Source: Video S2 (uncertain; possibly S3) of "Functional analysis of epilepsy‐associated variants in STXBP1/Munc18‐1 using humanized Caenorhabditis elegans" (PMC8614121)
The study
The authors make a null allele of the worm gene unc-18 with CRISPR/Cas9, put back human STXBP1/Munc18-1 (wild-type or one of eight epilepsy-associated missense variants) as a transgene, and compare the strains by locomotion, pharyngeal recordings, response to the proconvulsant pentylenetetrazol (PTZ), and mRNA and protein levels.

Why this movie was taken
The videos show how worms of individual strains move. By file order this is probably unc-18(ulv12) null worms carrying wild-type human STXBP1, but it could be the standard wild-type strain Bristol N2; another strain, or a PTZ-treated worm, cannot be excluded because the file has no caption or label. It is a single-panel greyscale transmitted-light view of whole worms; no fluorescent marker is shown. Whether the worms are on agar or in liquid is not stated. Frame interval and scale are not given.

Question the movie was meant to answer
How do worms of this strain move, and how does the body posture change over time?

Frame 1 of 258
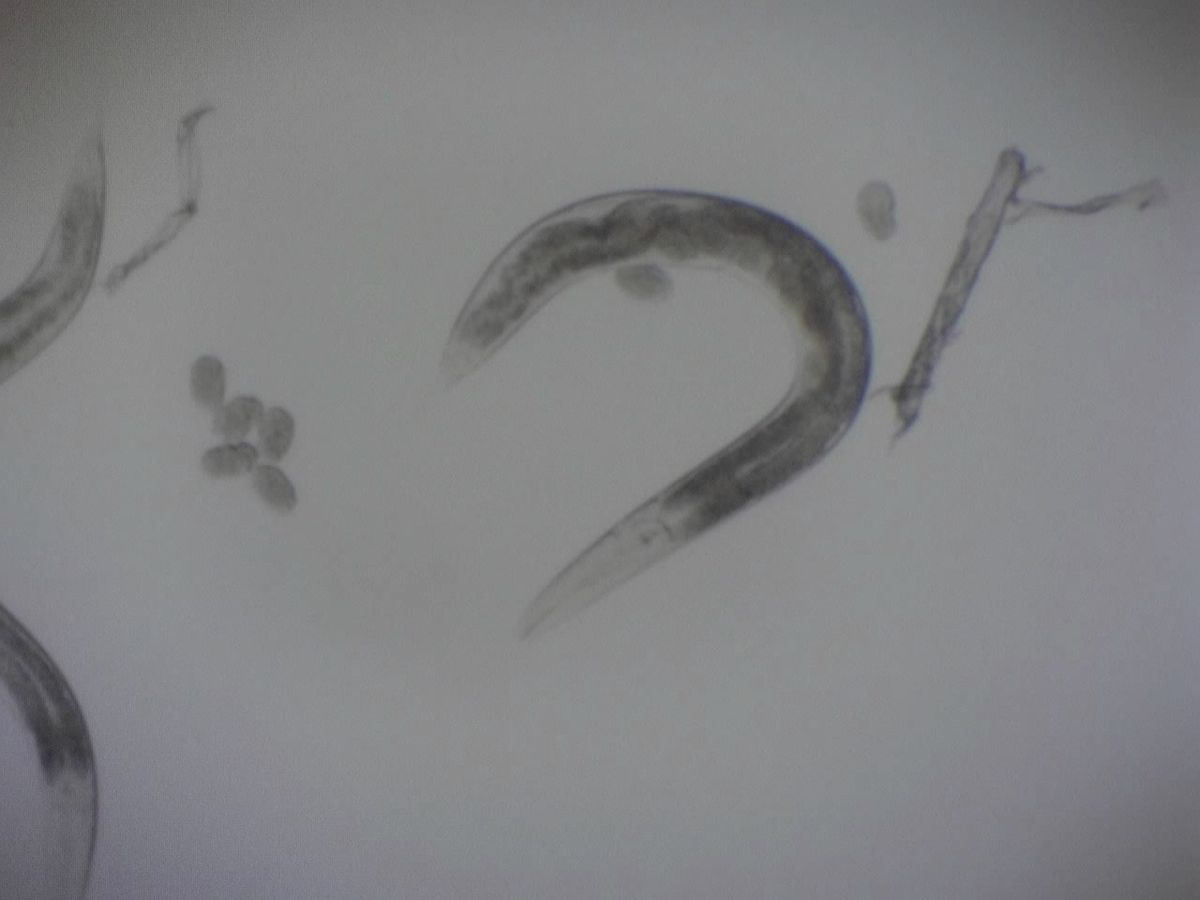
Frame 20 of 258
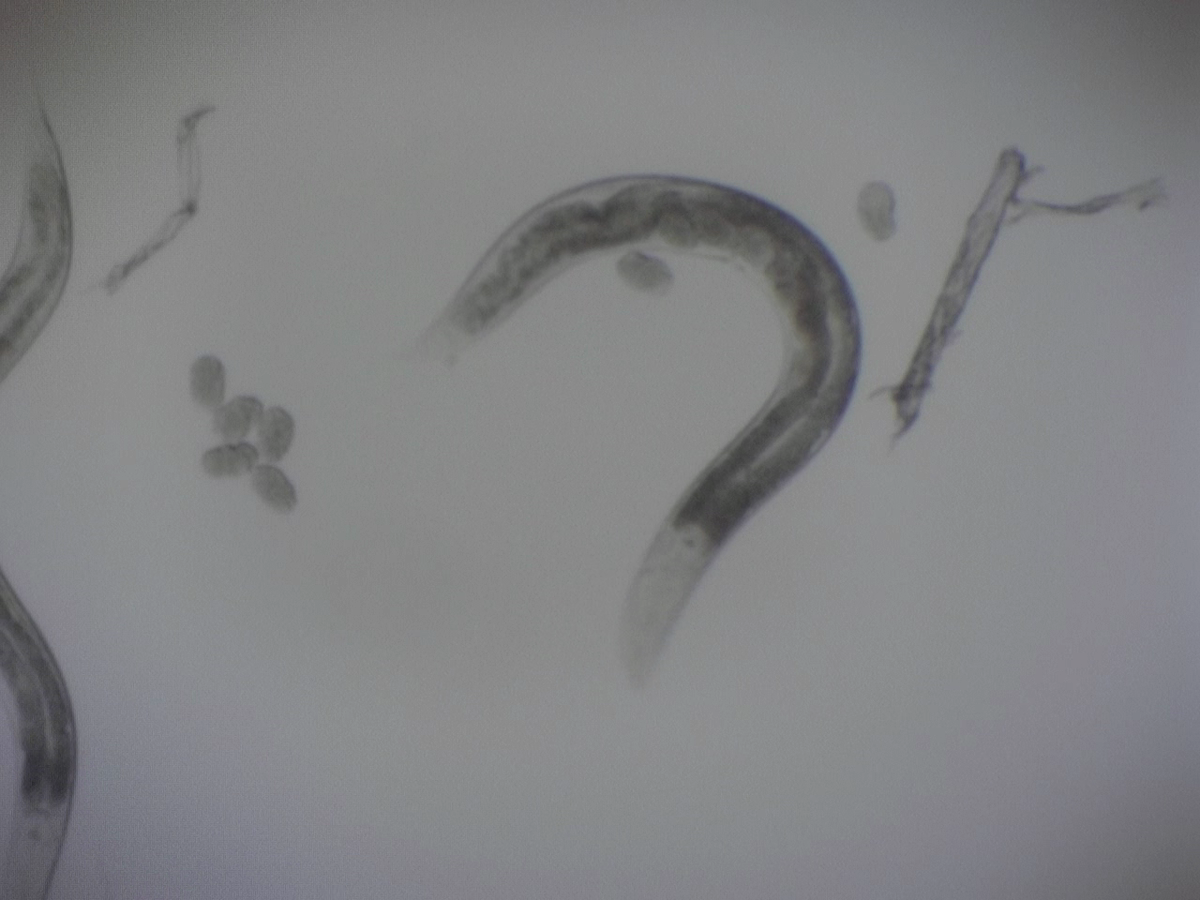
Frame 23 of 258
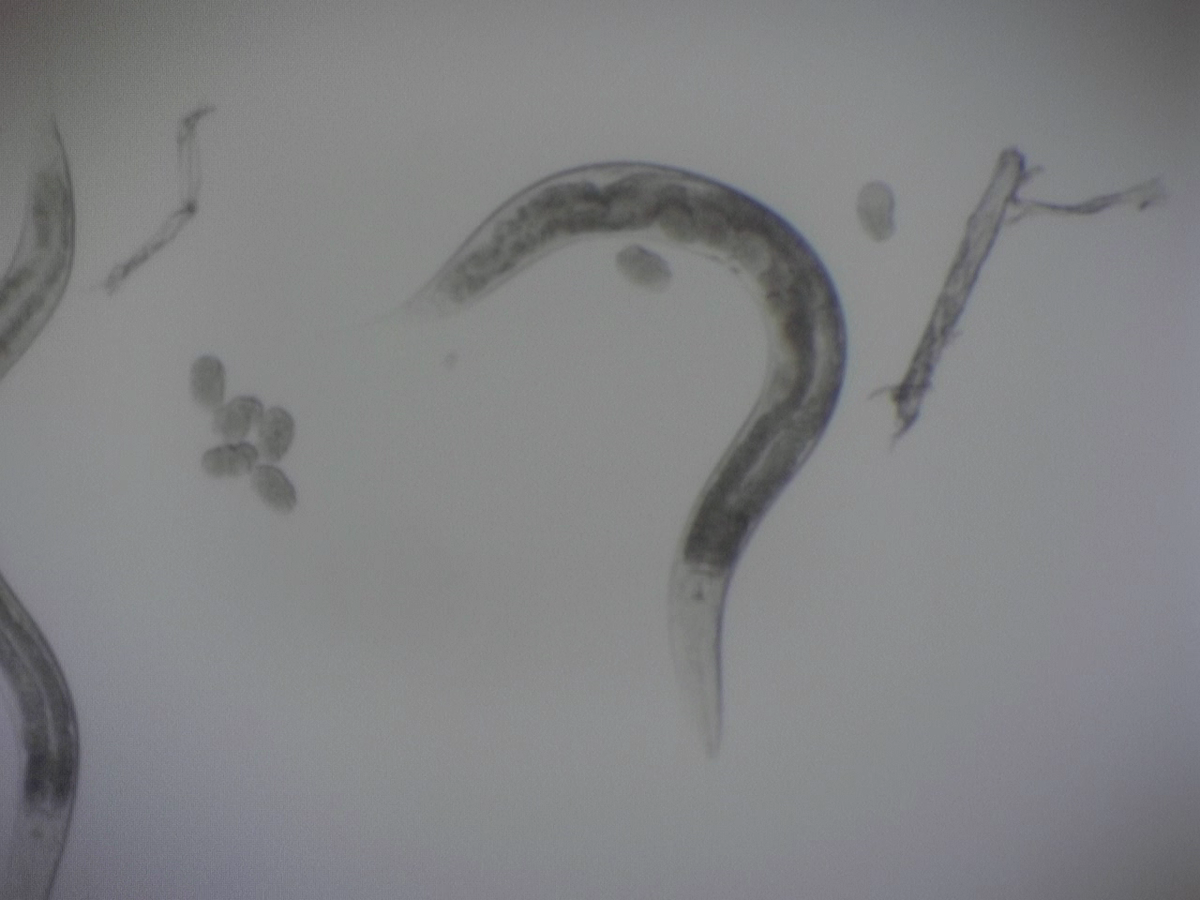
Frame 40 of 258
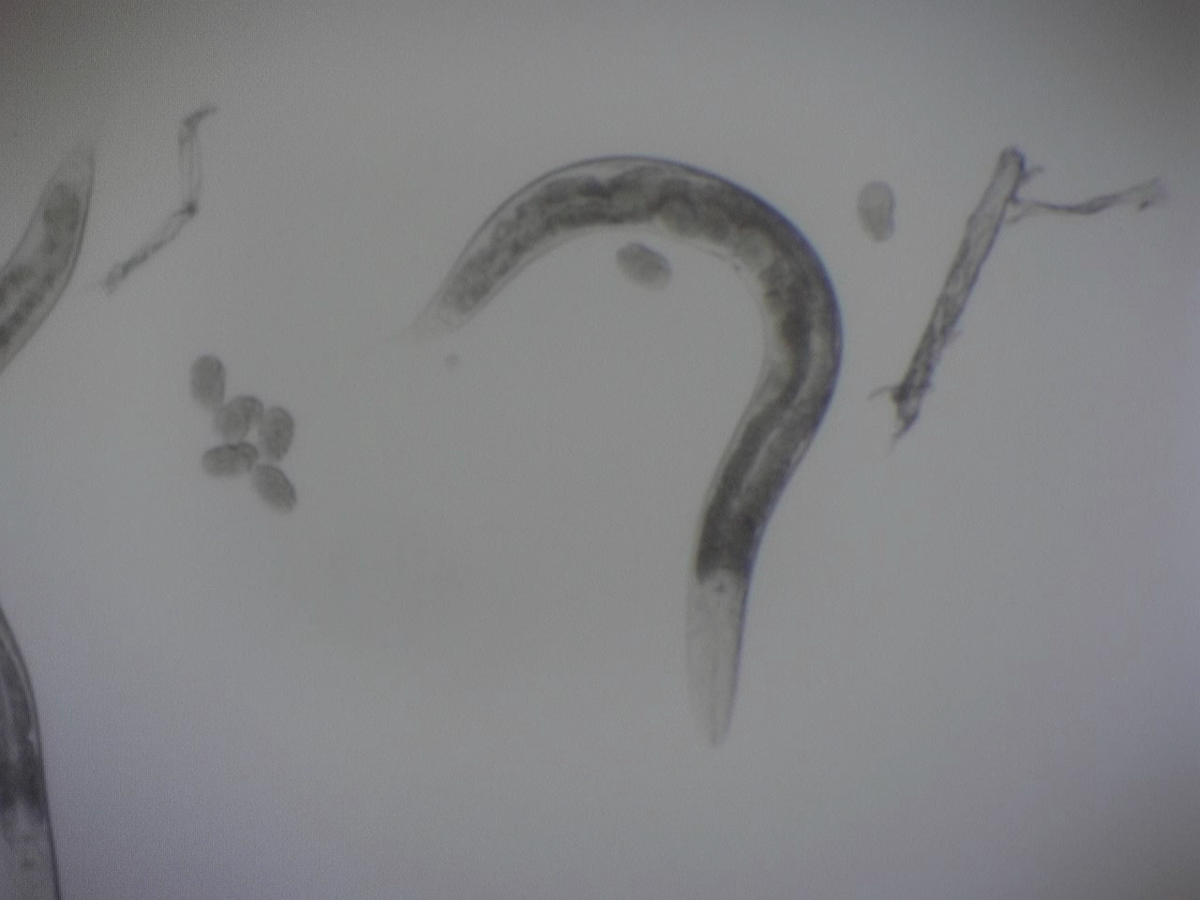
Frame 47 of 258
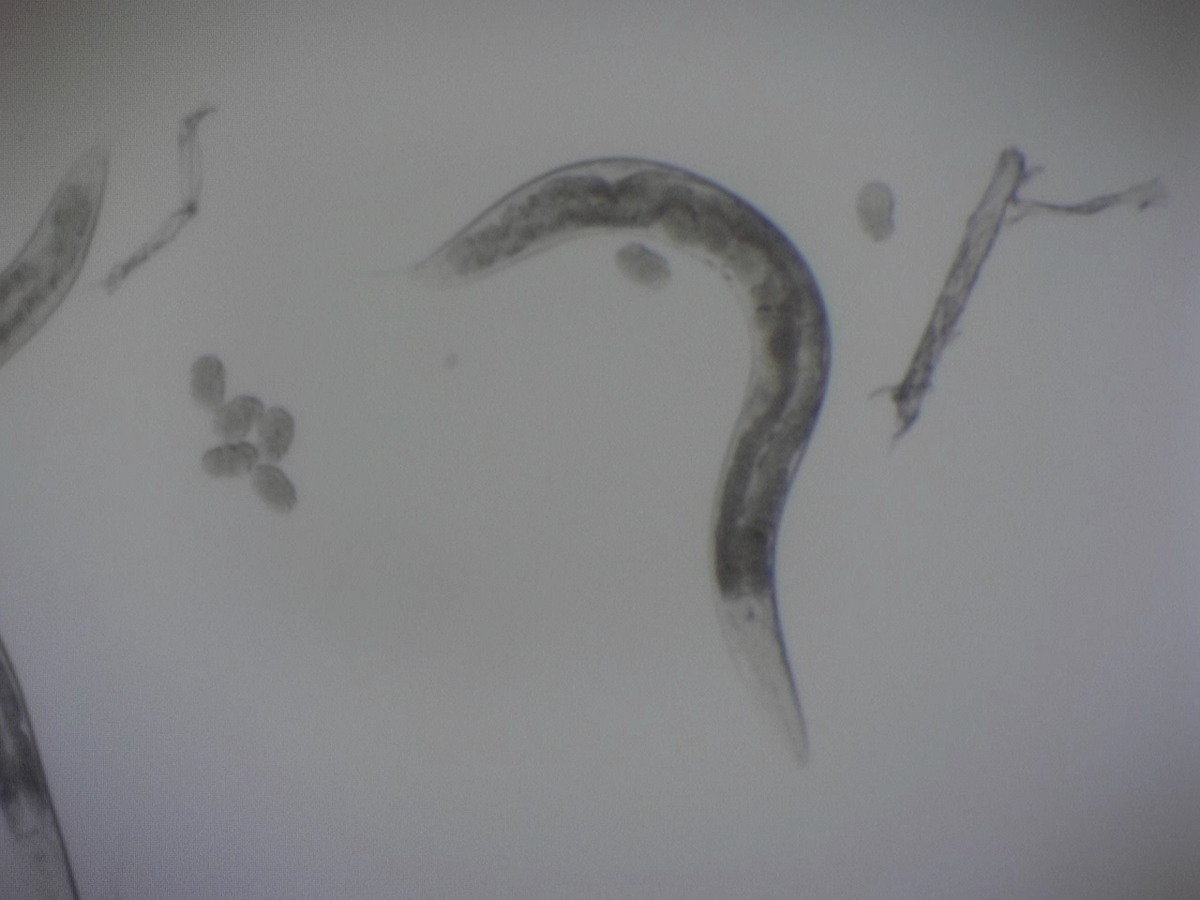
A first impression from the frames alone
Head bobs are real shortening of the head, superimposed on continuing dorsal-ventral swings. Seen: the head shortens and widens, then re-extends, many times (for example 1-8, 15-23, 87-95, 165-171, 227-235, 250-258), while the rear half hardly moves. The widening and the grinder's approach to the intestine argue against tilt. Known: normal bending needs dorsal and ventral muscle to alternate; head bobs over a still rear are scored as seizure-like in PTZ-treated GABA-receptor mutants (PMC6200019). Inference: both sides contract together in short pulses on top of working alternation, a partial failure of reciprocity rather than paralysis. The background predicts only locomotion. Strain and drug are unknown.

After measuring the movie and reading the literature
Head-bobbing seizure: the worm's head shortens and widens
One worm's head really does shorten and fatten 21 times while it slowly swings, but this pull-back and push-out is what the field already counts as a drug-induced 'head-bobbing convulsion', and the movie is very probably one of the paper's own convulsion videos.

The limits come first. Nothing here records muscle or neuron activity, the file carries no strain, drug or frame rate, and the main count comes from one worm.

A nematode normally bends its head by contracting one side while the other relaxes, which moves the nose sideways with little change in head length. Here the head itself shortens and fattens repeatedly. After marking near-duplicate frames, I measured length and width in every frame and searched for shortenings automatically. There are 21. Width rises as the head shortens and falls as it re-extends in 21 of 21, and 15 shorten the head by at least 10%. The log-log slope of width on length is about -0.6, near the -0.5 expected at constant volume and far from the zero expected for tilt. The grinder is seen, not measured, to close on the intestine. The observation stands, except that the rear changes posture more than the reader allowed.

Bobs occur on top of slow swings, but I do not claim independence. Head length and angle are uncorrelated, and net angle change is at most 10 degrees in 18 of 21 events. Their frame-to-frame changes, however, are correlated (r = -0.37), beyond all 190 circular shifts. The two sides may contract unequally during a bob.

Another movie in the same format, s001, repeats it: width rises then falls in 26 of 31 shortenings. Its overall correlation is weak because segmentation fails for part of the trace; past that part it is -0.82. In s002 head length stays at 78-85 pixels over frames 300-640, with no 10% shortening, but that method was poor, so the negative is weak. The three remaining opened movies were not measured.

The meaning is ordinary. The paper describes rescued worms, Video S2, as fully coordinated, and three pentylenetetrazol videos: unc-49 bobbing, wild-type rescue not bobbing and P335L bobbing. Files s001-s003 fit that trio, with the non-bobber in the middle, so this movie is probably S5 or S7. This is inference from file order and behaviour, not a label. Figure 4 plots these events as convulsions; Figure 2 shows only locomotion. PMC6200019 defines the head-bob as extension and retraction of the anterior pharyngeal region along the body axis. The reader's 'real shortening' is thus the definition of the phenotype.

What is left is a measured size and a matching widening. Net shortening of both sides, hence some co-contraction, is a reasonable inference; partial failure of reciprocal inhibition is untested. I score it low.

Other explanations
1) Tilt or defocus: width should not rise; it rises in 21 of 21. Under 3%. 2) Repeated frames or drift: repeats removed without changing r; background objects stay in place. Under 1%. 3) Normal movement of an N2 or rescued worm (the supplied guess, Video S2): the paper calls those fully coordinated; this worm does not travel and bobs axially. About 6%. 4) Untreated shrinker behaviour of a GABA mutant: reported as touch-evoked. About 3%. 5) Strict alternation of one side at a time: predicts bending rather than 7-21% shortening with widening; but length and angle changes are coupled (r = -0.37), so unequal contraction of the two sides during bobs is possible and partly supported. 6) Pharyngeal muscle pulling the nose: would not by itself pull back the intestine front; minor contribution not excluded.

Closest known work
Nearest: PMC6200019 (opened by passages). It defines a head-bob as 'an extension and retraction of the anterior pharyngeal region of the worm, along the anterior-posterior axis', with a paralysed posterior, in unc-49 worms on PTZ. Same: axial head shortening over a mostly still rear. Left as new: only the measured size (7-21%) and the matching widening in one worm; no width measurement appears in the passages I read. PMC8614121 (source, opened): same assay, counts of bobs. PMC11296113 (opened by passages): unc-49 deletion, head-bobbing convulsions and shrinker assay. PMC11074783 (opened by passages): PTZ head seizures in unc-18 null and missense worms. PMC7986531 (search entry only): inhibition in dorsoventral alternation. Williams et al. 2004 is cited by these as the original; not opened.

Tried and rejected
Independence of bobs from swings: came out against (r = -0.37). First tracker misplaced the intestine front. Checks gave no usable result; a check segmented s002 wrongly. Row method: invalid on the main movie and spiky in s001. A check's s001 part used a background from too few frames (52 valid frames, 7 events, 7 of 7 at 6 px; at 10 px only 2 of 3) and was replaced by a check. s001 at full range has weak length-width correlation (-0.38 in a check, -0.21). Bob rate in seconds not calculated: frame rate unknown.

